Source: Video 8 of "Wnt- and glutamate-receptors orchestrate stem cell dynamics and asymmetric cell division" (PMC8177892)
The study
The authors culture single mouse embryonic stem cells and test how Wnt pathway components and AMPA/Kainate-type glutamate receptors affect the cells' thin signalling protrusions (cytonemes), their interaction with Wnt3a-coated beads, and their division.

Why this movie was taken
It shows living cells with a double knockout of GriK1 and GriK3, Kainate receptor subunits, from two clones (#1 and #2). Cells were seeded about 4 h earlier, stained with CellMask Deep Red (a plasma membrane dye) and imaged on a spinning disk confocal (40x) every 10 s for 10 min. The methods mention no beads for this imaging. Greyscale is inverted: darker means more dye. The paper does not say what the dark spots are. Overview shots have a min:s clock and a 10 µm scale bar; yellow boxes mark regions shown magnified, with enhanced contrast. The clips seem to play one after another, probably restarting in time; their exact order is unsure. The last frame, a close-up, has no clock or scale bar.

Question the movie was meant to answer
Do cells lacking these subunits have thin protrusions, and what do any protrusions do over minutes?

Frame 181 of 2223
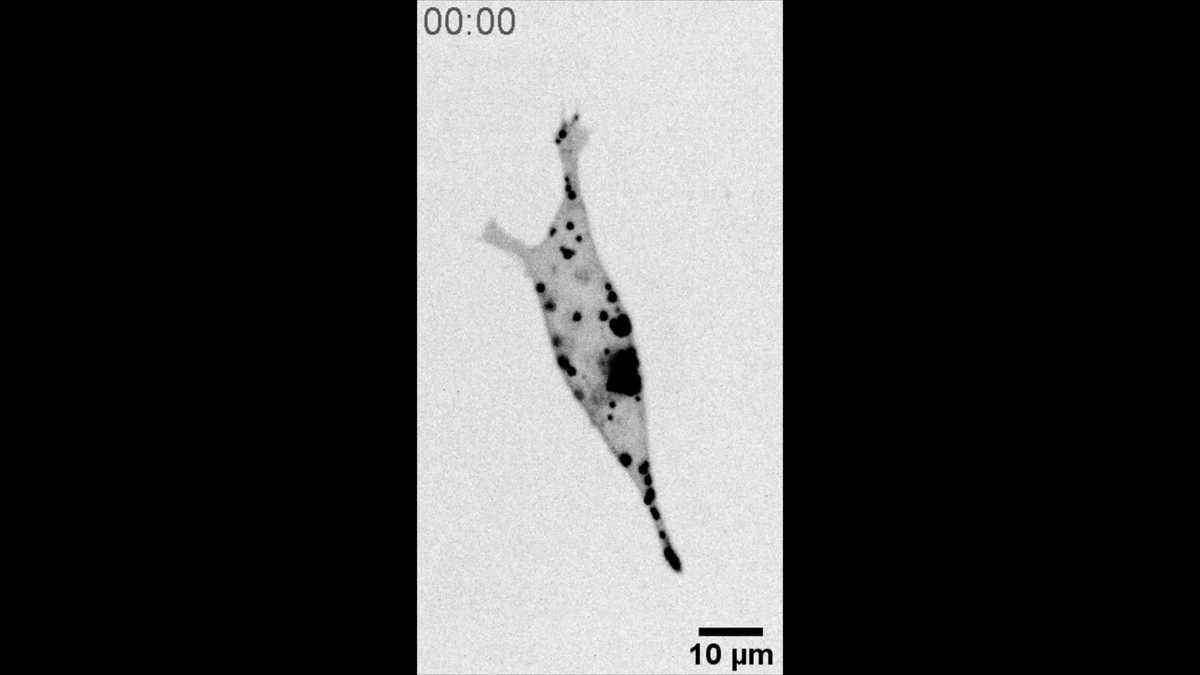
This is a single mouse embryonic stem cell lacking GriK1 and GriK3, two subunits of the Kainate-type ion channels that glutamate opens. Embryonic stem cells need Wnt to self-renew, and in earlier work they reach for a local Wnt source with actin-based cytonemes; blocking AMPA/Kainate receptors reduced calcium transients and capture of Wnt3a beads at these cytonemes, but not cytoneme formation (PMC7132109). With no beads mentioned here, the movie tests the more basic point genetically: whether cells without these subunits still make thin protrusions, and how those move.

About 4 h after seeding, the cell is spread and strongly polarised, roughly 75 µm long and about 15 µm across its body, so losing both subunits has not prevented this cell from extending processes. One end narrows into a stalk with a small fan bearing a few short, fine spikes. A broader side arm ends bluntly and looks lamellar. The opposite end tapers to a long, narrow tail. Such paired, elongated processes are typical of single embryonic stem cells, and that work counts them as large cytonemes, which contain tubulin as well as actin and carry thinner ones (PMC7132109). The tail need not be a trailing end, and the spikes could be thin cytonemes or ordinary filopodia.

The membrane dye labels the surface faintly and dark spots intensely. These are probably endosomes or lysosomes that took up dye, including a large cluster in the body and a file along the tail; dye aggregates on the surface remain possible.

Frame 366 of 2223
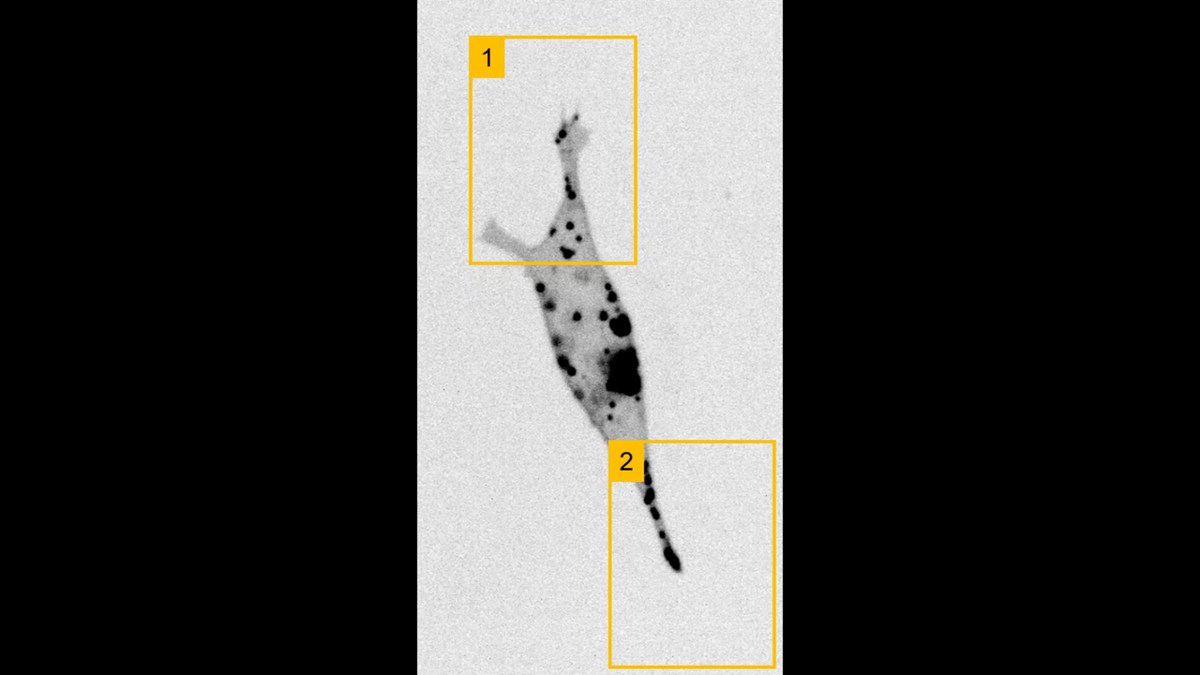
Over ten minutes, this double-knockout cell keeps building and dismantling protrusions while its body stays in place, so losing both subunits does not abolish thin protrusions here. The side arm I called blunt and lamellar sends out a fine process within the first minute, which nears the edge of the view by 04:50. The arm then narrows to a slender, spot-bearing strand, and from about 09:20 its thread kinks and is drawn back. The opposite fan collapses to a single spike by 01:20, forks after 07:40 and is a single spike again by 09:20. The tail also sprouts: a short blade at 05:00 becomes a thin process at least 15 µm long by 06:50, gone by 08:40, when a small veil is standing at the tail's base. It is therefore not simply a trailing tail.

Such turnover probably reflects local actin assembly and disassembly, with no end winning enough traction to move the cell; the kink suggests a thread that lost its tension or its grip. Dark spots rearrange throughout and appear within the side arm, which favours transported endosomes or lysosomes over fixed surface aggregates. The current image returns to the starting state to mark close-ups; the cell did not revert.

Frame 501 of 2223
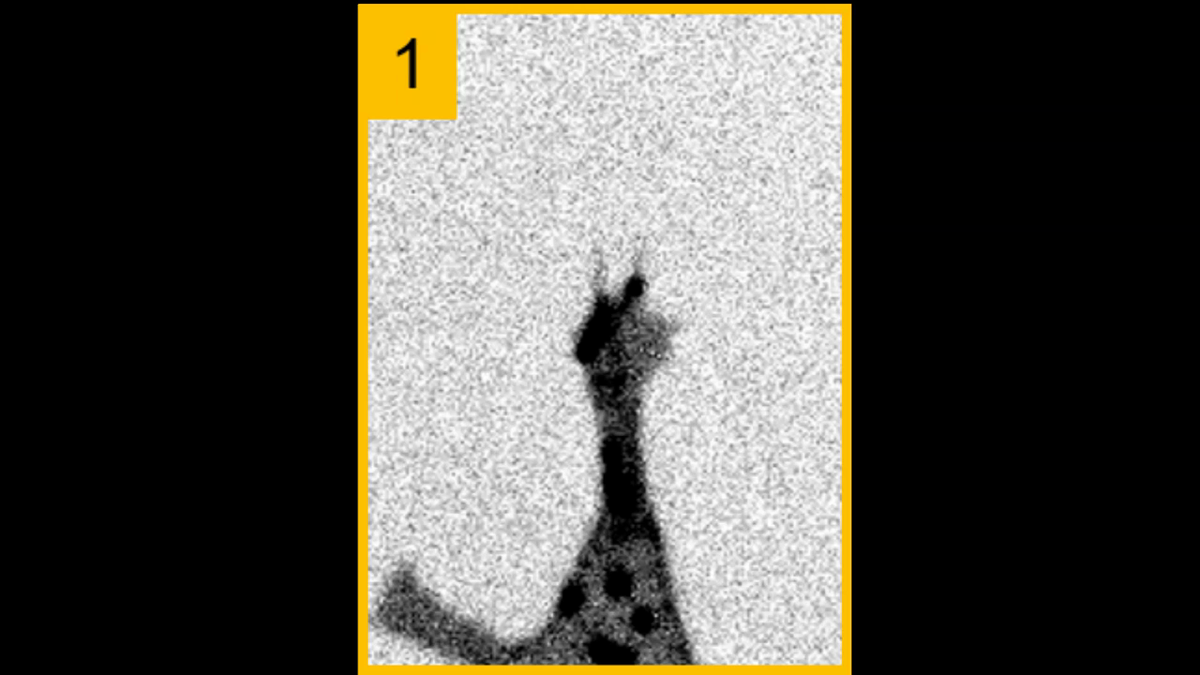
The cell has not changed over this interval: the movie holds its starting state, then magnifies the fan and side arm. The stretched contrast makes the stalk look darker and merges neighbouring spots, so this is not new dye uptake.

The close-up shows that this double-knockout cell builds two kinds of edge on one small fan. Two hair-thin spikes, roughly 2-3 µm long judging from the overview, rise beside the dark spots at its tip, while a pale, thin veil spreads from its flank. In other cells, bundled actin supports such spikes and branched actin such veils; here the dye reports only membrane. At this length the spikes fit ordinary filopodia, and shape alone cannot make them cytonemes.

The side arm flares at its end and holds no dark spots yet, unlike the stalk. It is probably a thin, recently extended sheet that organelles have not entered, with its angular tip perhaps held by adhesions.

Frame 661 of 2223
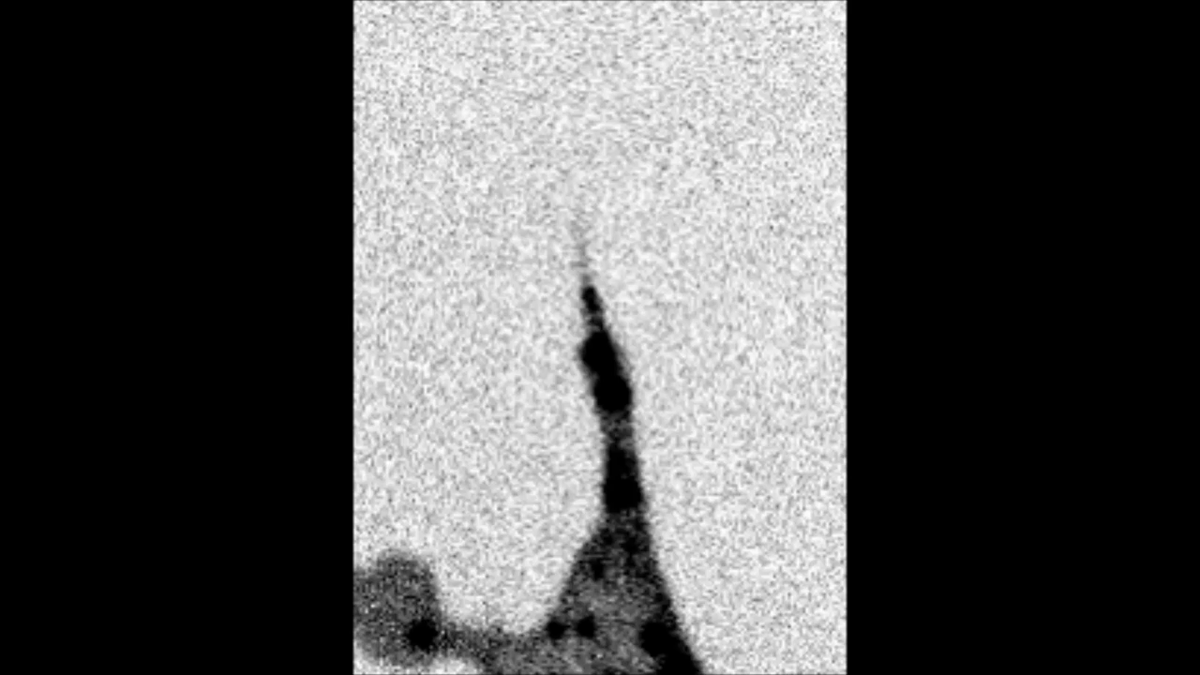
The knockout cell now reshapes its fan from a two-spiked, veil-edged tip into a single tapering process. Both spikes first lengthen to roughly 4 µm and splay apart as the veil shrinks; then, within about a minute of the start, the second spike is gone, either folded into the first or retracted. The stalk keeps its reach, and the remaining faint spike extends about as far as the pair did at their longest. The tip therefore collapses sideways, not lengthwise, probably as the veil's branched actin disassembles while a bundled core persists. This is the same collapse seen in the overview, replayed enlarged, not a second one.

The side arm does the reverse: its angular end first narrows, then swells into a broad lobe. The overview at the same stage shows that this swelling is no longer the arm's end, because a pointed tip and thin thread reach on beyond the close-up's edge. The lobe's ragged margin there fits a lamella spreading behind a leading spike better than a pressure-driven bleb. A dark spot now sits in the arm, reaching the lobe's neck, and spots shift along the stalk too, which supports mobile organelles entering after the membrane has extended.

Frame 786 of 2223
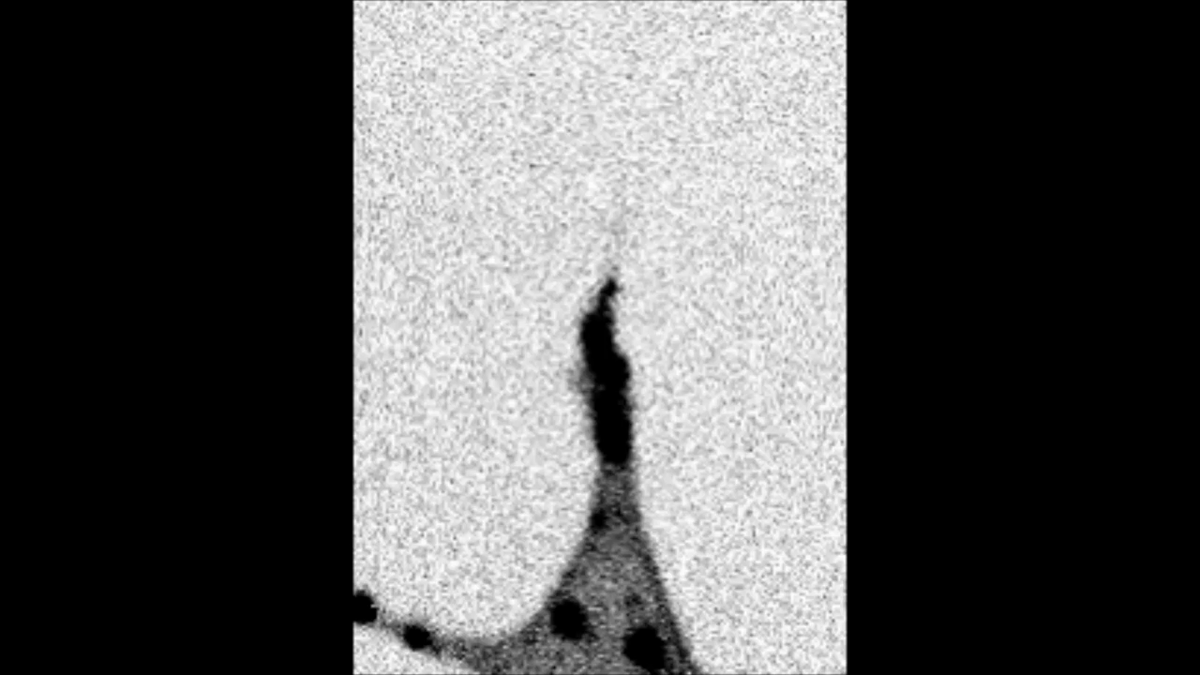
The knockout cell splits its process tip, then rejoins it, so its reach depends on repeated remodelling of a lasting stalk. The single spike first persists and lengthens to about 7 µm while the tip beneath it broadens. The tip then bends over and forks into a short nub and a longer, slanting prong drawn out to roughly 12 µm; this is the overview's late fork. Over about half a minute the prong swings steadily upright, still ending in a faint thread, and closes the cleft against the nub. The two prongs thus appear to zip together, and the thread leans past the nub before shortening to the present faint spike. A swinging thread may be free of the substrate or be pulled by tension at its base.

Dark material fills the stalk to about the prong's former height, probably as organelles moved outward.

The side arm's swelling narrows within about half a minute, partly reforms twice and then disappears, which fits a weakly held lamella that spreads and withdraws repeatedly. The arm has thinned to a strand beaded with spots, as if membrane and cytoplasm drained away around the organelles.

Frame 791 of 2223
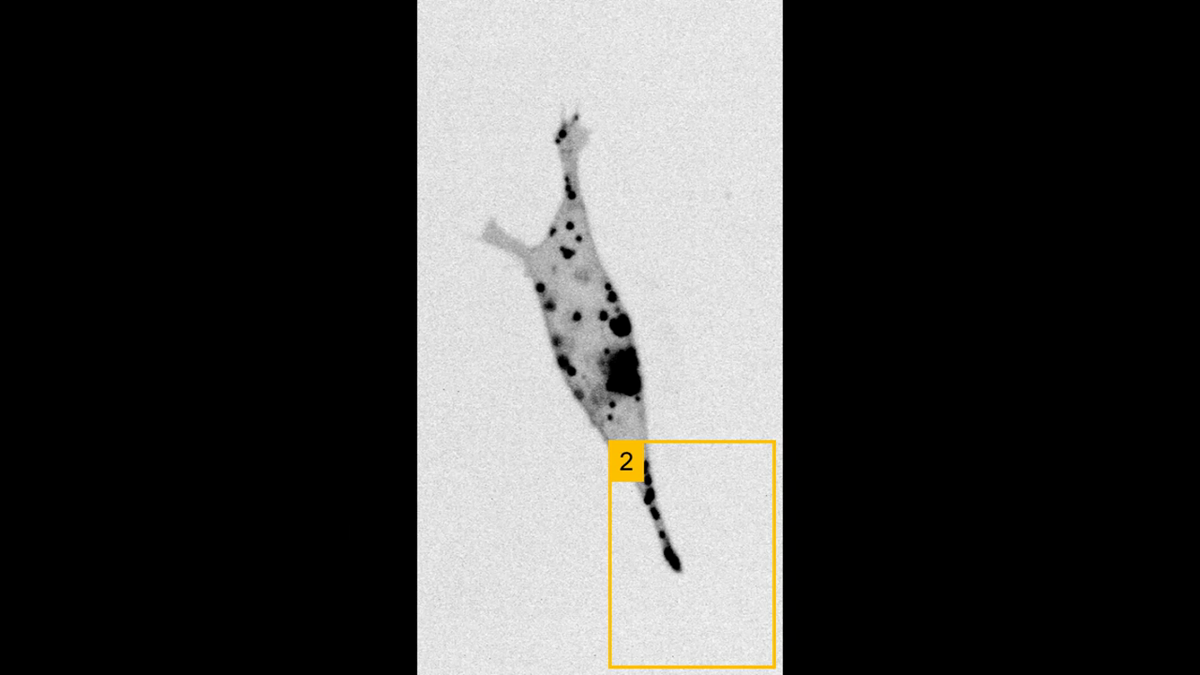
The knockout cell has not reverted: the movie has gone back to its starting state to mark the tail for a close-up, so nothing biological happened in this interval.

At this starting point the tail is a narrow process roughly 20 µm long, filled with a file of dark spots right up to a dense cluster at its blunt tip. The side arm, by contrast, is still empty. If the spots are endosomes or lysosomes, the tail is probably an older process with microtubules for transport, or a retracting one in which organelles have piled up; a still cannot separate these.

No thin spike projects from the tip yet, although the fan's spikes show at this contrast; fainter ones could be missed. The blade and long process seen in the overview at 05:00 and 06:50 therefore probably arose anew from this organelle-packed end, which the close-up can test.

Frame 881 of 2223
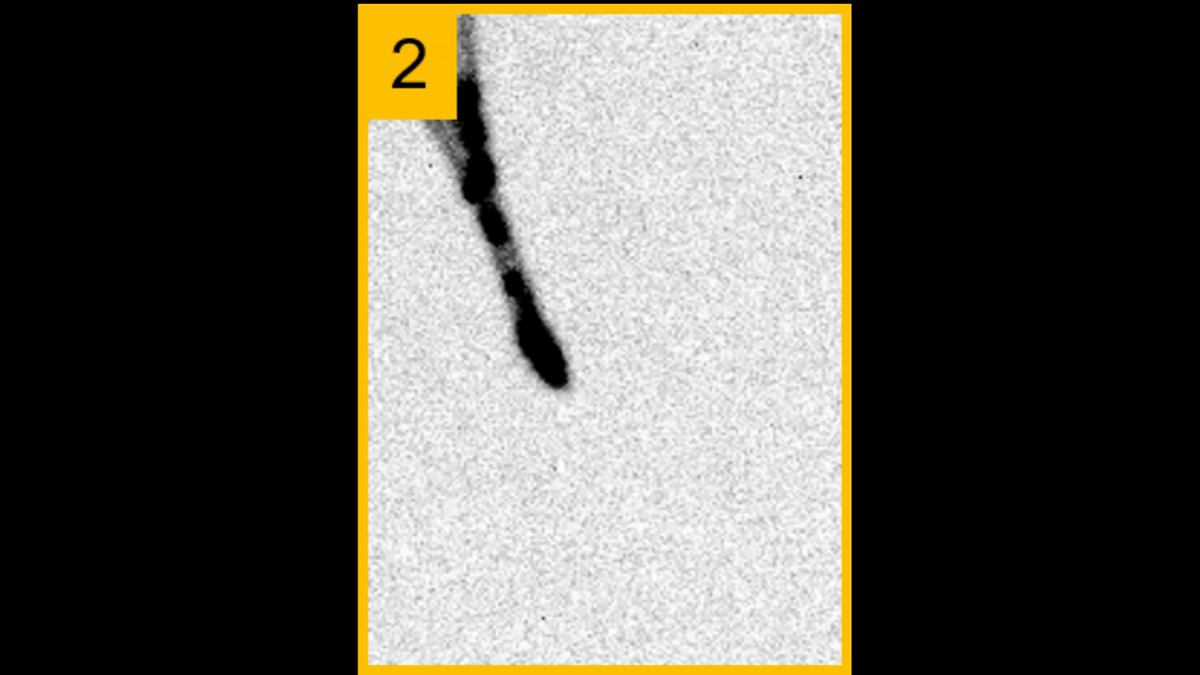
The knockout cell's tail has not changed: its spot pattern and blunt end match the starting state, so this is the same moment enlarged, and the merged, darker spots come from the stretched contrast.

The enlargement does settle one point. Even with faint membrane made easier to see, no spike or veil extends beyond the tip, although hair-thin spikes were visible on the fan under similar treatment. The tail therefore probably starts without an active leading edge, and the blade and long process seen in the overview would have to form anew, though a very thin or out-of-focus filament could still escape detection.

The tail itself is roughly 1-2 µm wide, too thick for a single filopodium. It instead resembles the large, tubulin-containing processes that earlier work on these stem cells also calls cytonemes (PMC7132109). Pale membrane bridges the gaps between spots, so the tail is a continuous tube nearly filled by its probable organelles. Such crowding fits either organelles delivered outward, perhaps along microtubules, or cytoplasm drained during retraction; only movement can separate these.

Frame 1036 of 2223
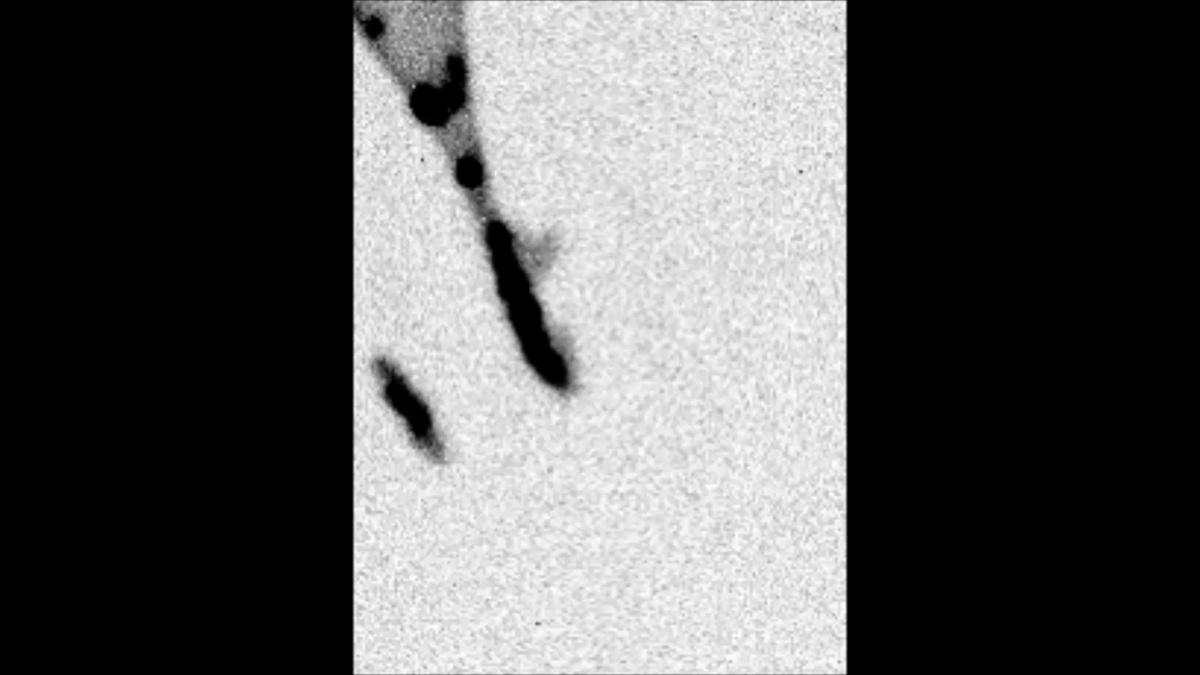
The knockout cell's tail loads its distal half with organelles, then pushes membrane out sideways while its tip stays in place. Spots first separate and shift near the tail's broad base. Dark material then gathers farther out, and the dense tip cluster becomes about twice as long. Because the tip has not pulled back, this favours outward transport, probably along microtubules, over crowding by retraction, although individual spots cannot be followed.

A faint fringe first comes and goes along one flank of the shaft. Late in the interval, a pale veil about 2-3 µm wide appears on the other flank beside the cluster's inner end, with a fainter fringe near the tip. These are probably small actin-driven lamellae. New growth thus begins on the flanks, not the blunt end as I expected; whether organelle arrival helps trigger it is unknown.

A separate dye-rich rod, about 6 µm long, also drifts into focus from outside. It tumbles, touches or overlaps the tail's tip for a single image, and lies apart again ten seconds later. It is probably floating debris or a cell fragment; the tail's unchanged reach argues against a severed tip. It is not the overview's 05:00 blade, which is joined to the tail after the rod has left focus.

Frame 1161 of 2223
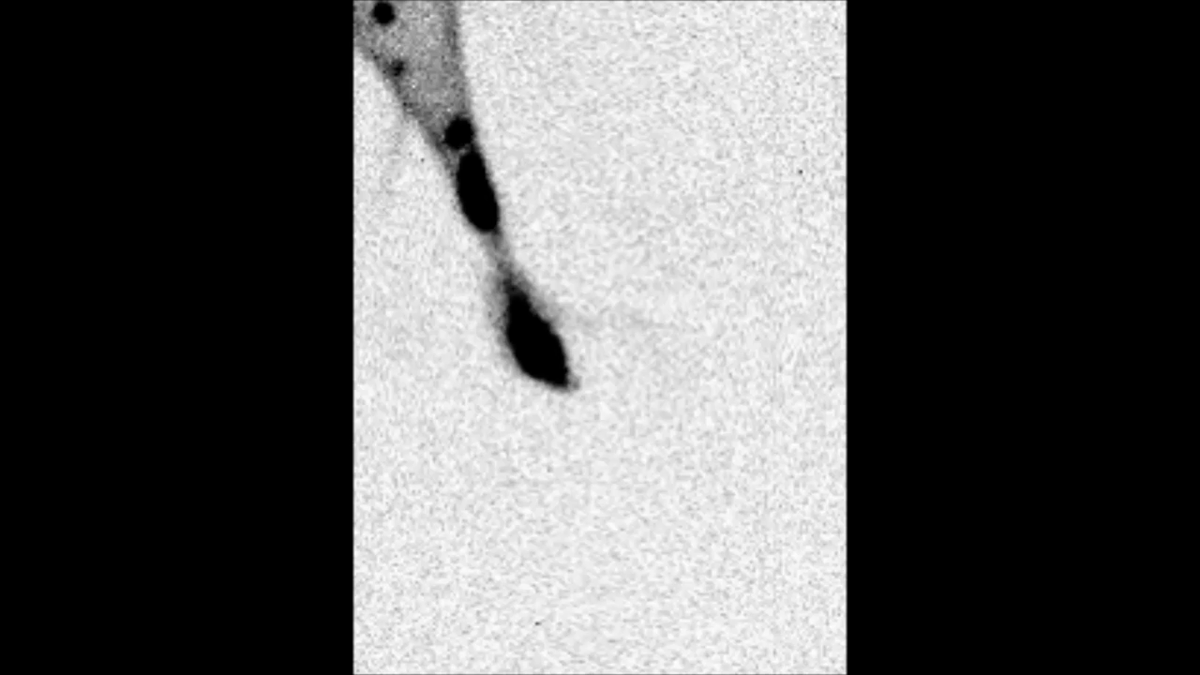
The knockout cell turns the tail's side membrane into a long, short-lived thin process, then withdraws it. The fringe beside the cluster first swells into a rounded lobe, then narrows to a slanting blade. The blade draws out into a process about 5 µm long, tapering into a faint thread that reaches the edge of the view, at least 15 µm in all. This is the overview's process at 06:50, and it grew from the flank. The same process sweeps from pointing back toward the body, through sideways, to slightly past the tip, before it shortens to a stub and disappears. As in the fan, a lamella probably folds or collapses around a bundled actin core.

Probing does not stop there. A new veil, some 3-4 µm wide, spreads where the tail meets the body and shrinks to a fine spike, and a fainter thread, roughly 8 µm long, extends from the tip region and swings. Its remnant is barely visible beside the cluster now. The tail's tip holds still and organelles remain in its shaft and end, suggesting that the tail is a stable base for repeated brief probing.

The separate rod blurred and drifted away, supporting free debris.

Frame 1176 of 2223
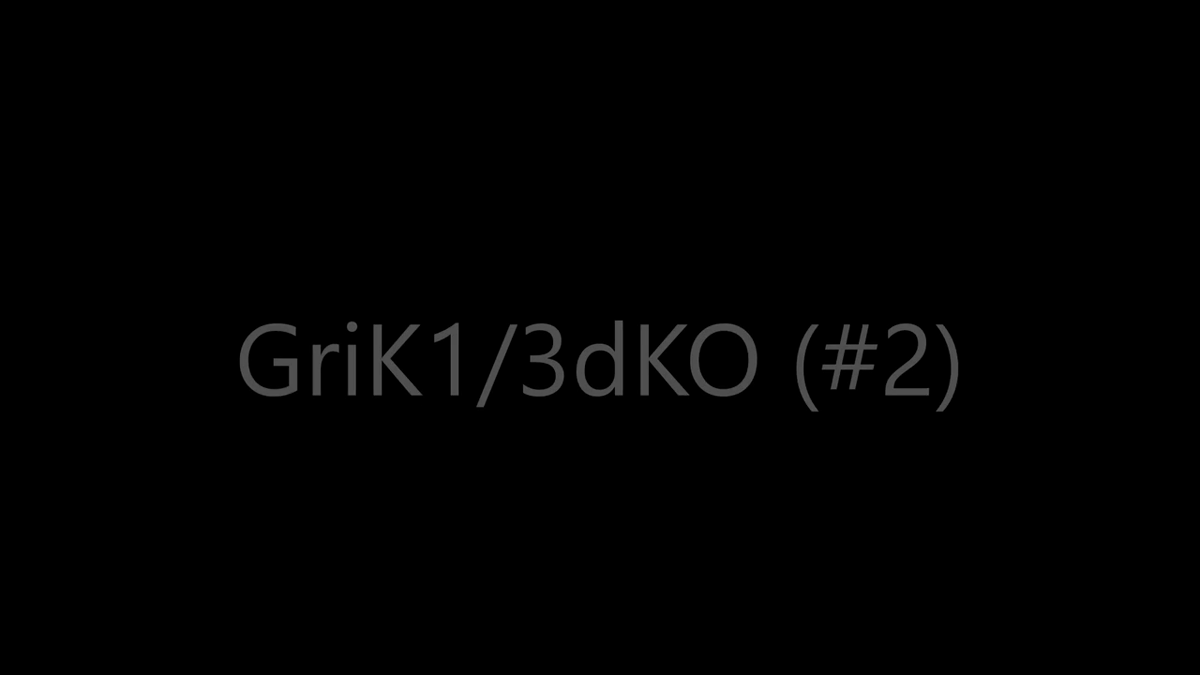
No cell is in view: a title card introduces the second GriK1/GriK3 double-knockout clone, so the cell followed so far was from clone #1.

A second clone matters because each knockout line is normally grown from one edited cell and can carry its own off-target mutations or adaptations, such as raised expression of other glutamate receptor subunits. The first cell showed that thin protrusions can form and turn over without GriK1 and GriK3. If a clone #2 cell also extends and withdraws them within minutes, that ability is less likely to be a quirk of one line. If it does not, clonal differences or ordinary cell-to-cell variation could explain it.

The features to compare are veils that give way to spikes, growth from a process's flank and movement of dye-rich spots into processes. One cell per clone still cannot show whether protrusions are rarer or shorter than in wild-type cells, and without beads, their ability to engage Wnt stays untested.

